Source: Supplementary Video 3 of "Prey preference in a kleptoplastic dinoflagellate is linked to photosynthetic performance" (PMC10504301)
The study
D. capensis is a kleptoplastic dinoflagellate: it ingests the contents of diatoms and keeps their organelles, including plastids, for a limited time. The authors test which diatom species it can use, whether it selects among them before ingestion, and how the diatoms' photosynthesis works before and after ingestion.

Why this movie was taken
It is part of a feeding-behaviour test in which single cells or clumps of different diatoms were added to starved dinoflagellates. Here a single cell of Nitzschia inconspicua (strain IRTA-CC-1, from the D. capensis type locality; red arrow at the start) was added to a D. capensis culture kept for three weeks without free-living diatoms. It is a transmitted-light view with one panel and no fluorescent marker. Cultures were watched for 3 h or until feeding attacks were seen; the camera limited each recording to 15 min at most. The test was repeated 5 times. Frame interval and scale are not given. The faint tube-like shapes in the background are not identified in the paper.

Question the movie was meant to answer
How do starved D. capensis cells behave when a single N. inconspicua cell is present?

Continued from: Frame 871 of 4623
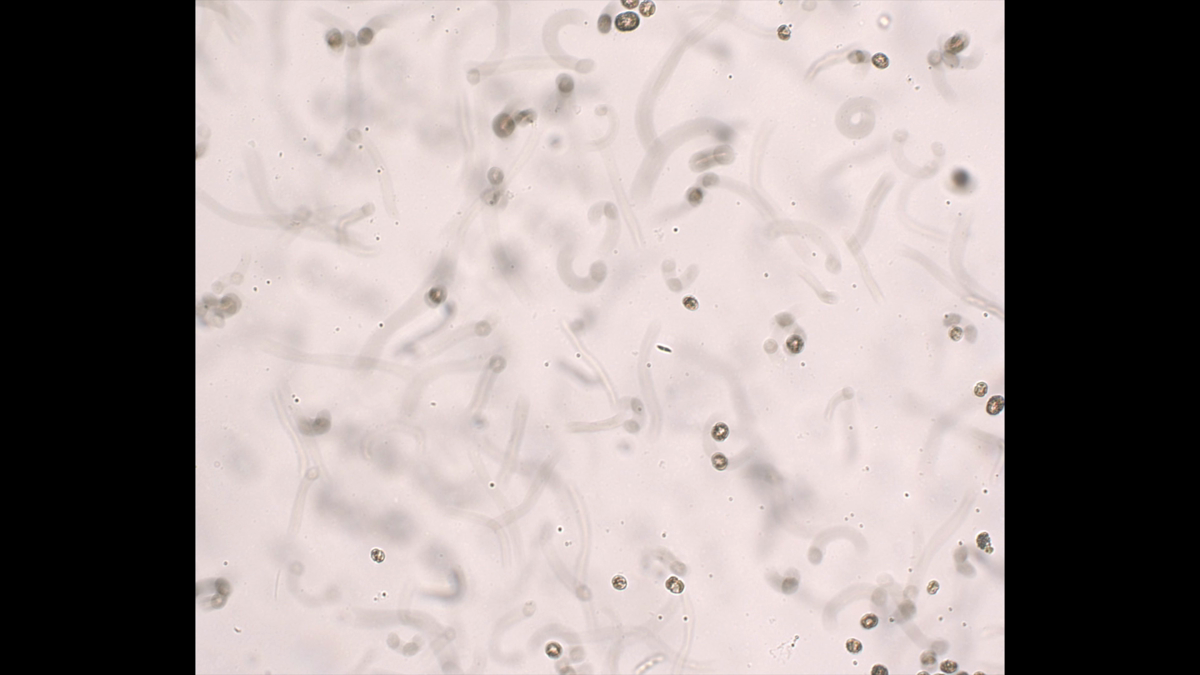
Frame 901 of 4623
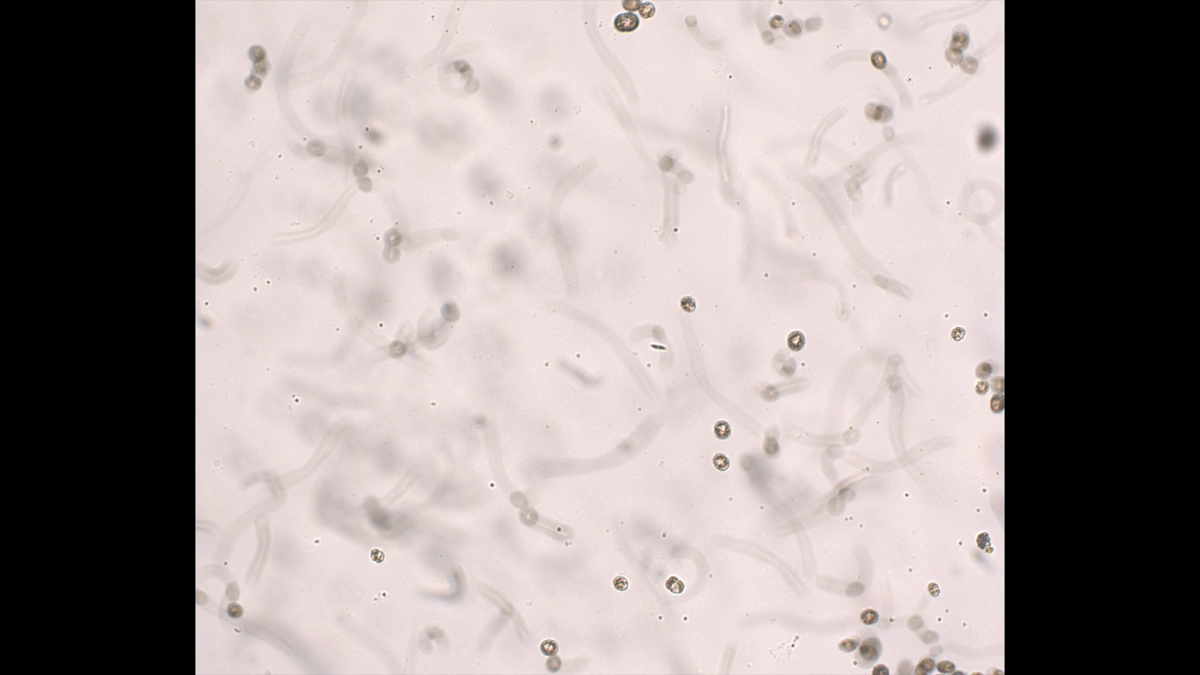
A pale *D. capensis* swimmer, or several in quick succession, now turns close beside *N. inconspicua* instead of passing straight on. A swimmer first comes within a cell's width of the diatom, then a body lies almost against one end, and finally one curls closely around it, leaving a hooked trail that is still there at the end. Brief contacts of this kind happened early in the recording too, so the approach is not new, but three in a row is unusual for this diatom.

Tight turning at one spot fits pre-capture inspection, in which a predator slows and turns more often on meeting a prey cue, so short-range detection is possible. Chance is a serious alternative: swimmers are dense here, the bodies change place each time, and the same turning is common around the central cell.

The diatom covers a little under half its length along the arc it was already following, at an unchanged pace, so it is gliding and has not been held or pushed off course. In earlier work on *D. capensis*, feeding cells attach by the ventral side and draw out the diatom's contents through a peduncle (PMC6642167). No attachment of that kind is visible.

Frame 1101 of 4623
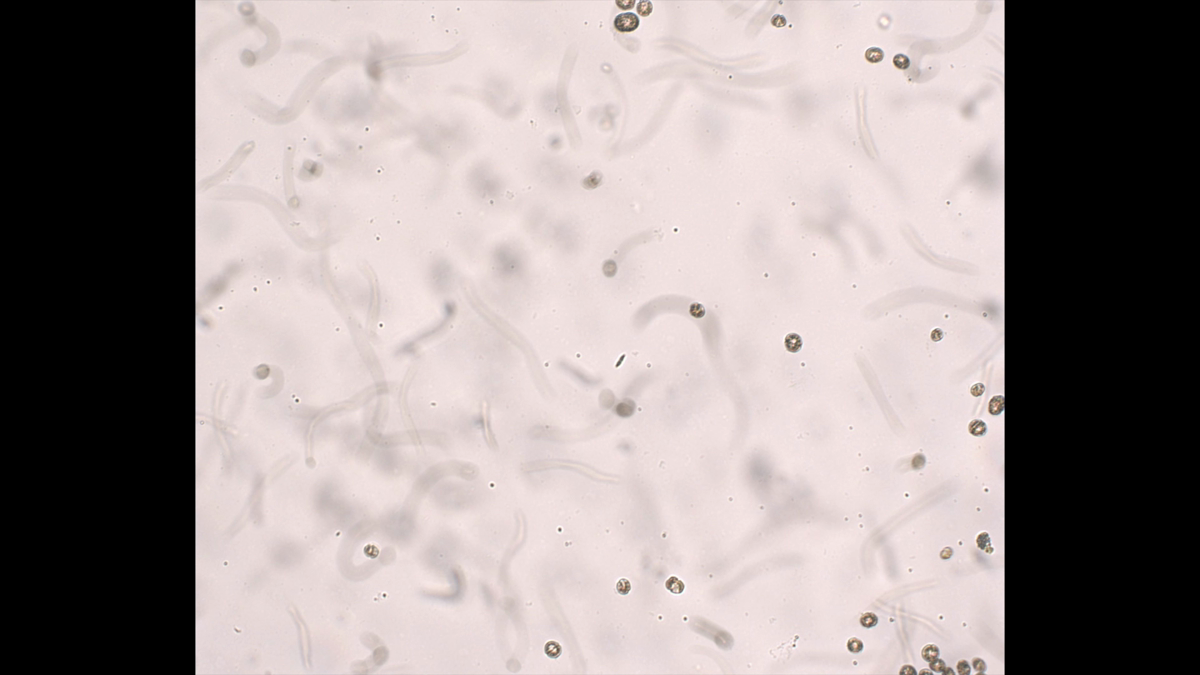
Swimming *D. capensis* visit the diatom a few more times, but each visit is brief and *N. inconspicua* glides off intact. After the hooking swimmer leaves, a rounded body lies against one tip, a darker one lies within about a length, and another trail curls round the cell; by a third of the way through all have gone. No body stays in place from one visit to the next, and dense traffic could produce such a series, so it reads as repeated brief encounters and at most as inspection without attachment. Swimmers later crowd its nearest settled neighbour, then leave. At the end two pale bodies lie a few diatom lengths away, untouching.

The diatom covers roughly two to three of its lengths at a fairly even pace, turning smoothly so that its long axis keeps lining up with its path. This is the best evidence yet for raphe gliding, since wakes or bumps should give jerky, unaligned shifts. In other raphid diatoms, actin and myosin are thought to drive adhesive mucilage along the raphe. The glide continues unchanged through the visits, so nothing suggests escape.

The settled pair nearby leaves, probably one cell after the other, while two cells settle side by side elsewhere. Resting thus appears to be a reversible state in live predators.

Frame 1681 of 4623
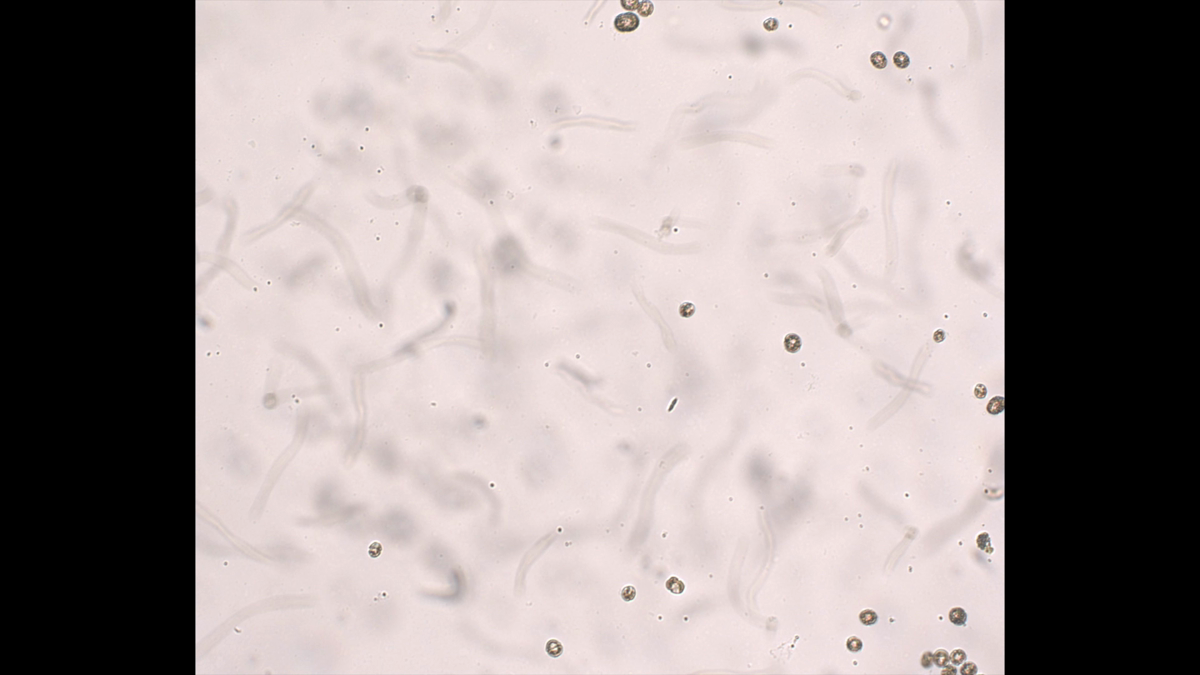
*Nitzschia inconspicua* keeps gliding freely while the starved *D. capensis* still ignore it. The diatom covers roughly seven of its own lengths in a broad U-turn, first away from its nearest settled neighbour, then across and partly back. It slows once early on, then stalls and backs slightly before going on, and it is faster in the second half. Its long axis swings through about half a circle and stays on the direction of travel, at roughly 25 degrees for each length advanced. Swimmers' wakes would hardly steer it so consistently. Another *Nitzschia*, *N. ovalis*, also glides in circles whose curvature matches that of its raphe (PMC11962607), so the same cause is likely here, though this view does not resolve the raphe.

A trail runs beside the diatom as it stalls, but similar trails at other moments leave its pace unchanged, so a link is doubtful, and no swimmer is seen to stay. The two pale bodies near it at the start soon leave, and its settled neighbour shifts only about half a diameter. Among the predators, two bodies briefly join a settled cell farther off, while other cells settle or depart. The diatom remains intact, with no attack visible.

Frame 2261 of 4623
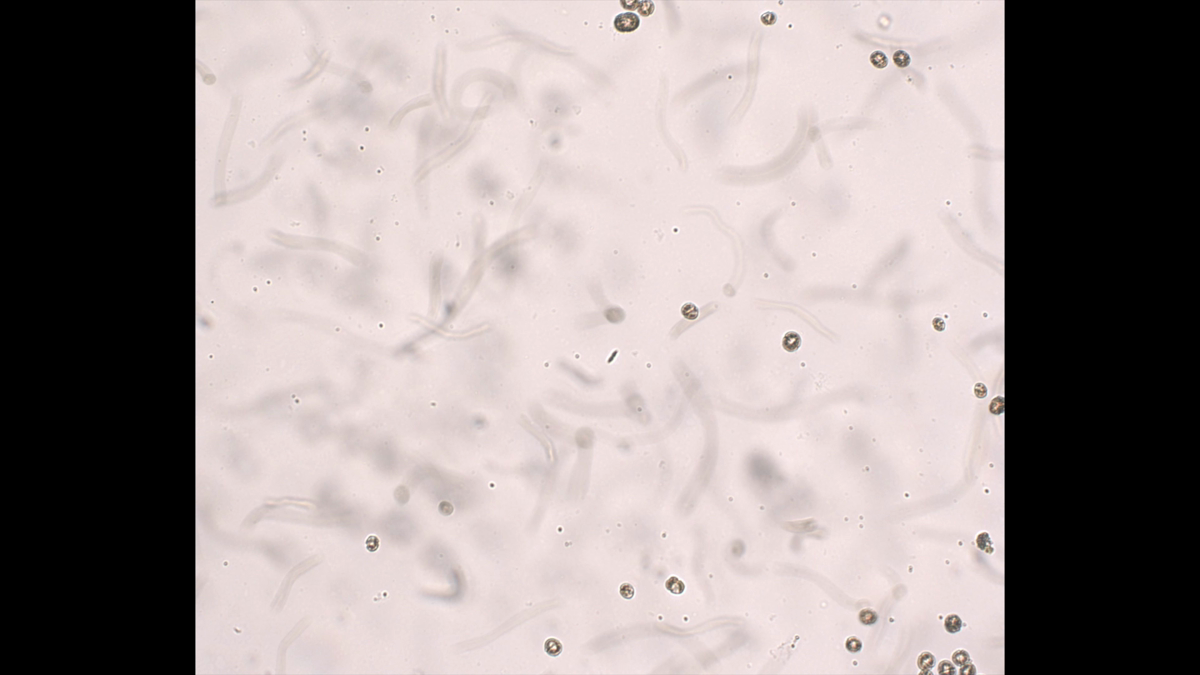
The *N. inconspicua* cell keeps gliding under its own power, and the starved predators still do not follow it. It sets off at full pace, stalls briefly about a third of the way through, then regains the same speed and halts again at the end, covering about seven of its own lengths in a second wide arc. Its long axis swings through another half circle in the same sense as before, so the two arcs together make nearly a closed loop, about five lengths across. Such steady turning with no predator in contact favours a built-in bias in its raphe propulsion over evasion, though I am inferring that mechanism.

The stall comes as a swimmer's trail crosses close to one tip, so a brief bump is possible, but the cell resumes on the same curve. The arc brings it within about three of its lengths of the nearest settled *D. capensis*, which hardly moves. At the end another swimmer turns sharply a few lengths off without staying, and most settled cells remain near their places. One small, intact diatom may release too little cue to draw predators beyond very short range, so hunger alone has not produced an attack.

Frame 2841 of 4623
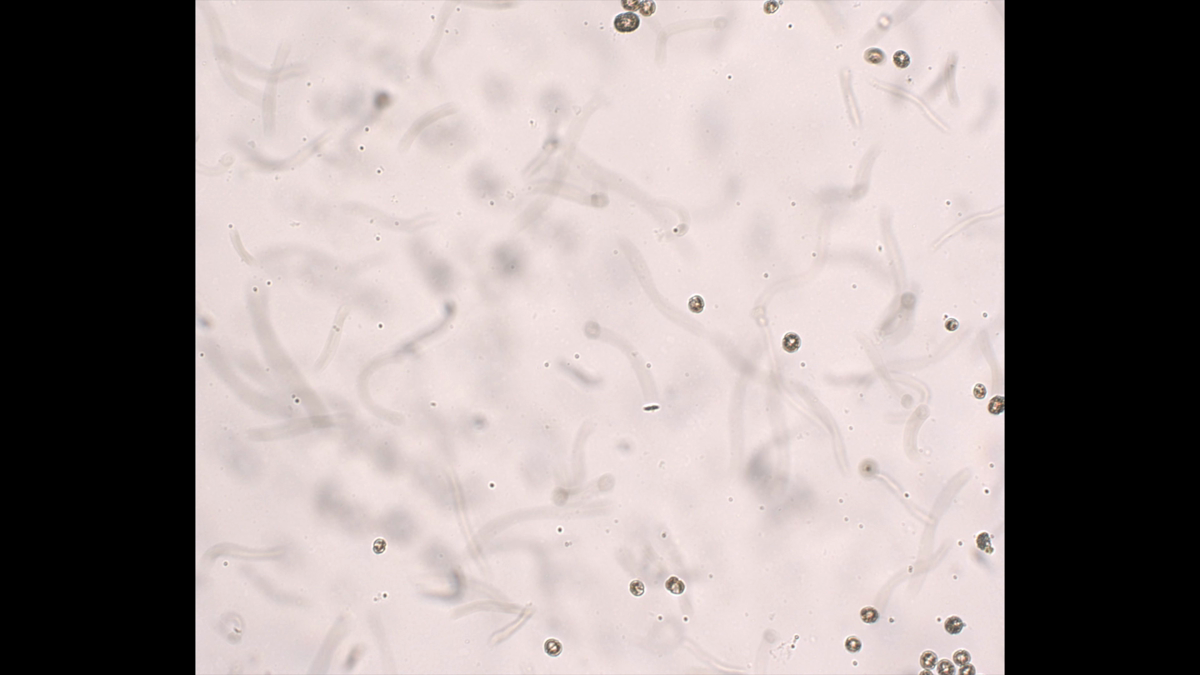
The *N. inconspicua* cell now reverses its glide and then recovers it, twice, and still no predator holds it. At first it backs nearly one length along its own axis and returns over the same ground, so its net displacement is almost nil. It then covers four to five lengths while its long axis swings through about a third of a circle, backs by roughly half a length without turning much, and moves forward again by more than a length. In gliding diatoms a reversal is a stop followed at once by movement led by the other end, with the body keeping its orientation (PMC11962607). That is the pattern here.

No swimmer lies against the diatom when these reversals start, so they are probably spontaneous switches of the raphe motor rather than responses to predators. They also show that neither end is fixed as the front.

By the end, one *D. capensis* trail runs right up to the diatom's flank, among the closest approaches so far; the diatom remains intact and keeps moving. Elsewhere, swimmers briefly crowd two settled cells early on and then thin out, so visits to neighbours continue without comparable attention to the prey.

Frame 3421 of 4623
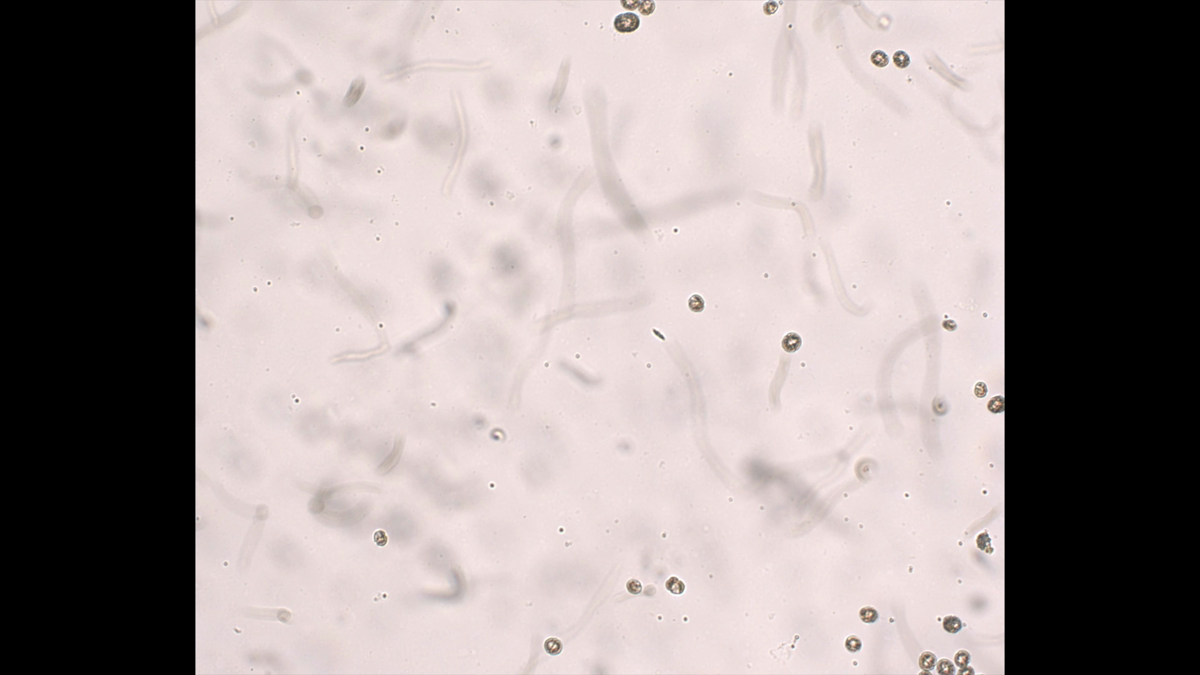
*Nitzschia inconspicua* goes on gliding in a wide arc and then reverses, still uncaptured. It covers roughly seven of its own lengths at a nearly even pace, its long axis turning through almost half a circle and lying on its path. It then comes to a halt and backs by about two-thirds of a length, its axis swinging back by a few tens of degrees as it retraces the arc. No swimmer lies against it when it halts, and the trail that ends near one tip at the last frame arrives after the backing has begun. The reversal therefore looks like a switch of the raphe motor, not a nudge. In another raphid diatom, the sense of curvature is mostly kept when gliding reverses, like a car backing with its wheels held (PMC13056149); this retracing fits that.

The arc takes the diatom within about three lengths of its nearest settled *D. capensis*, which stays put. Other trails reach the diatom during the turn, yet no swimmer is seen to stay, and it keeps moving smoothly. These contacts look like chance crossings. Most settled predators also hold their places, so a moving prey cell nearby does not rouse them.

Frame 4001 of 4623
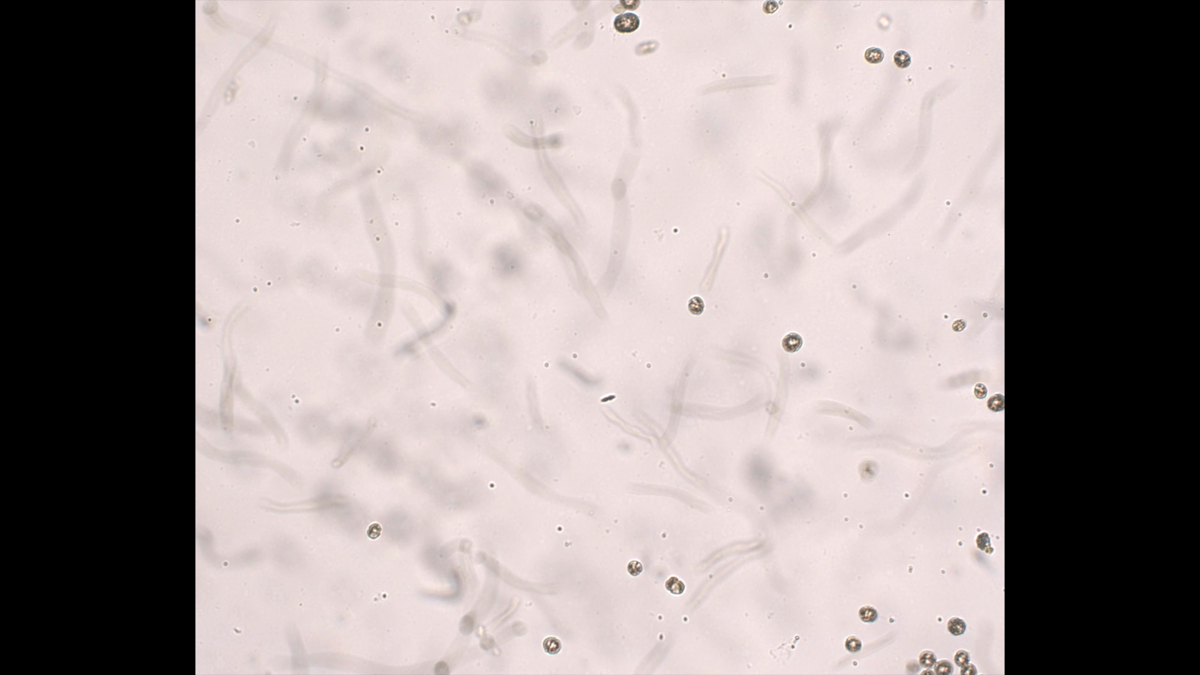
*Nitzschia inconspicua* keeps gliding in its reversed direction, intact and unpursued, and its path gradually straightens. It covers about seven of its own lengths in all, slowing slightly. Over the first half its axis swings through about a third of a circle, now in the opposite sense, as expected if the same curved raphe is being run backwards. Over the second half it advances about three lengths with hardly any turning. A fixed asymmetry alone would keep the curve constant, so the contact with the bottom probably changed: in *Craspedostauros australis*, gliding on one raphe branch gives tight curves and gliding on two gives straighter ones (PMC13056149). Whether this species does the same is a guess.

*D. capensis* swimmers come close early on and then leave. A broad trail later crosses the diatom, but its blur suggests a cell passing at another depth. Neither alters the glide noticeably.

The diatom moves away from its nearest settled neighbour, which stays put. One cell of a settled pair creeps about a diameter, and several swimmers briefly gather elsewhere at the end. Predators thus still meet one another without recruiting to this prey.

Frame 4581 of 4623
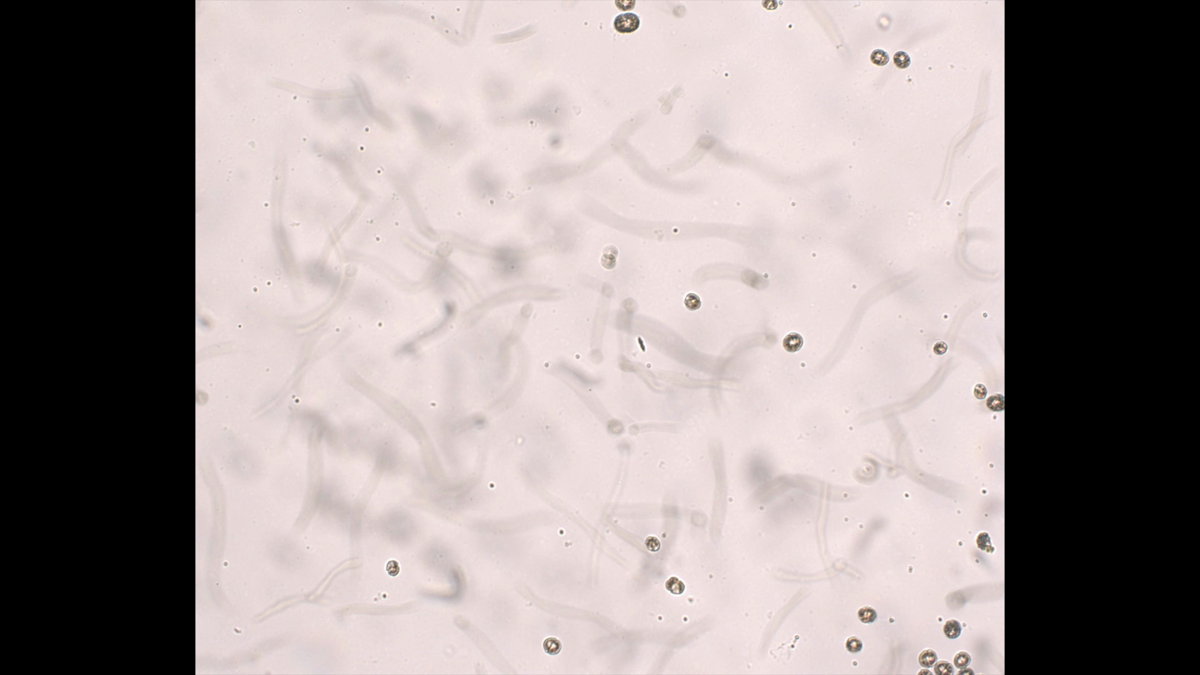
*Nitzschia inconspicua* completes its straight run with one more length, slows, and then reverses. It goes about six lengths with the other end leading, first back along the straight track and then off it in an arc that turns its axis through somewhat more than a quarter circle. Late on it halts and reverses once more, backing by about half a length. Curved gliding thus returns after the straighter run, in the turning sense seen earlier for this direction of travel, so steering varies but keeps its handedness.

A swimmer's body lies almost under one tip at the first reversal, though the diatom was already slowing; another touches its end soon after, and neither stays. No swimmer is in contact at the second reversal. *D. capensis* traffic is close again at the end, with several trails within about one length. Many of the bodies are probably trail ends, so this need not be recruitment. The nearest settled neighbour hardly moves although the diatom comes within about four lengths.

Some settled cells shift by a diameter or two, and one repeatedly blurs and sharpens at one spot while its neighbours stay sharp, probably spinning or bobbing. So settled cells are not all inactive, yet this starved group has still not attacked the single diatom.

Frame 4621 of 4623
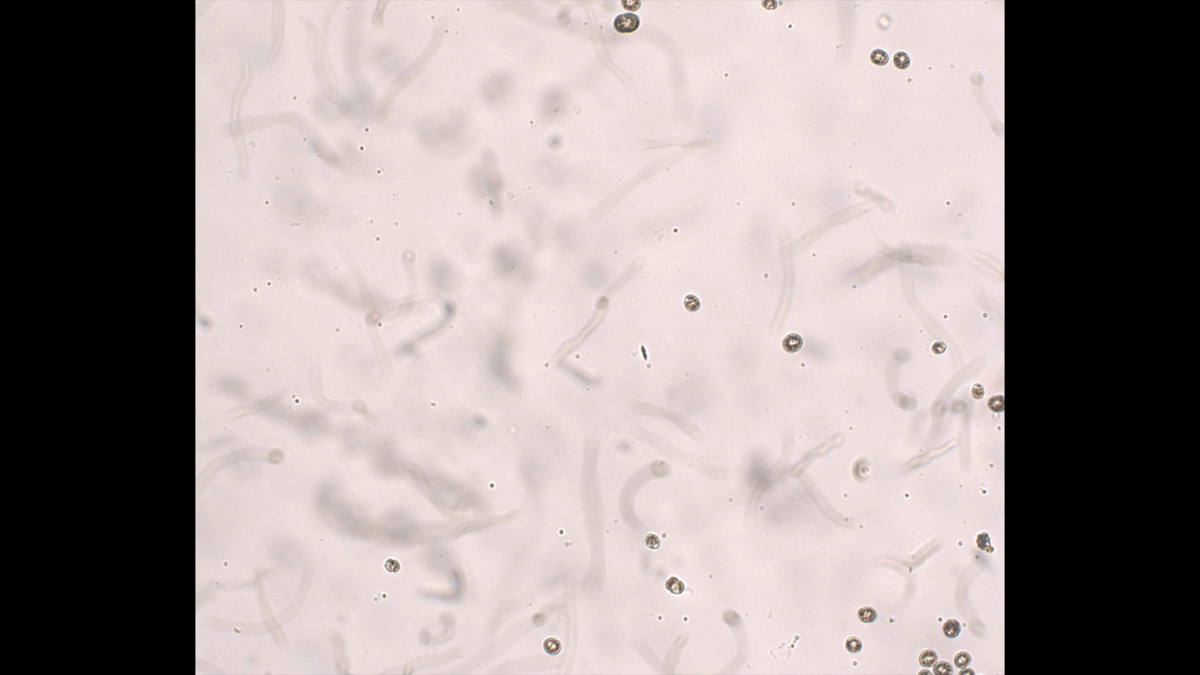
The starved *D. capensis* leave the single *Nitzschia inconspicua* alive and moving to the end. The trails that lay within about one diatom length have gone, and the closest swimmers are now a few lengths off, so the late crowding was probably chance traffic rather than recruitment. The diatom covers about half its length along its axis, still backing and at its usual gliding pace; the step is small only because the interval is short.

Its movement matters more than its intact outline. *D. capensis* sucks out the contents and leaves the diatom's silica shell behind (PMC6642167), so an eaten cell could still look whole, but an emptied shell would not go on gliding.

Trails also become sparse midway and then return, while settled cells stay sharp and in place. This probably reflects swimmers leaving the focal plane or a change in how their motion was recorded, rather than another surge.

Over the recording, hunger and repeated close passes led to no visible capture. One small diatom may release too little cue, or the cells may detect it and reject it; the movie cannot separate these. Nor does it show that this species is unusable: cultures kept with *N. inconspicua* maintained their plastids in earlier work (PMC6642167).

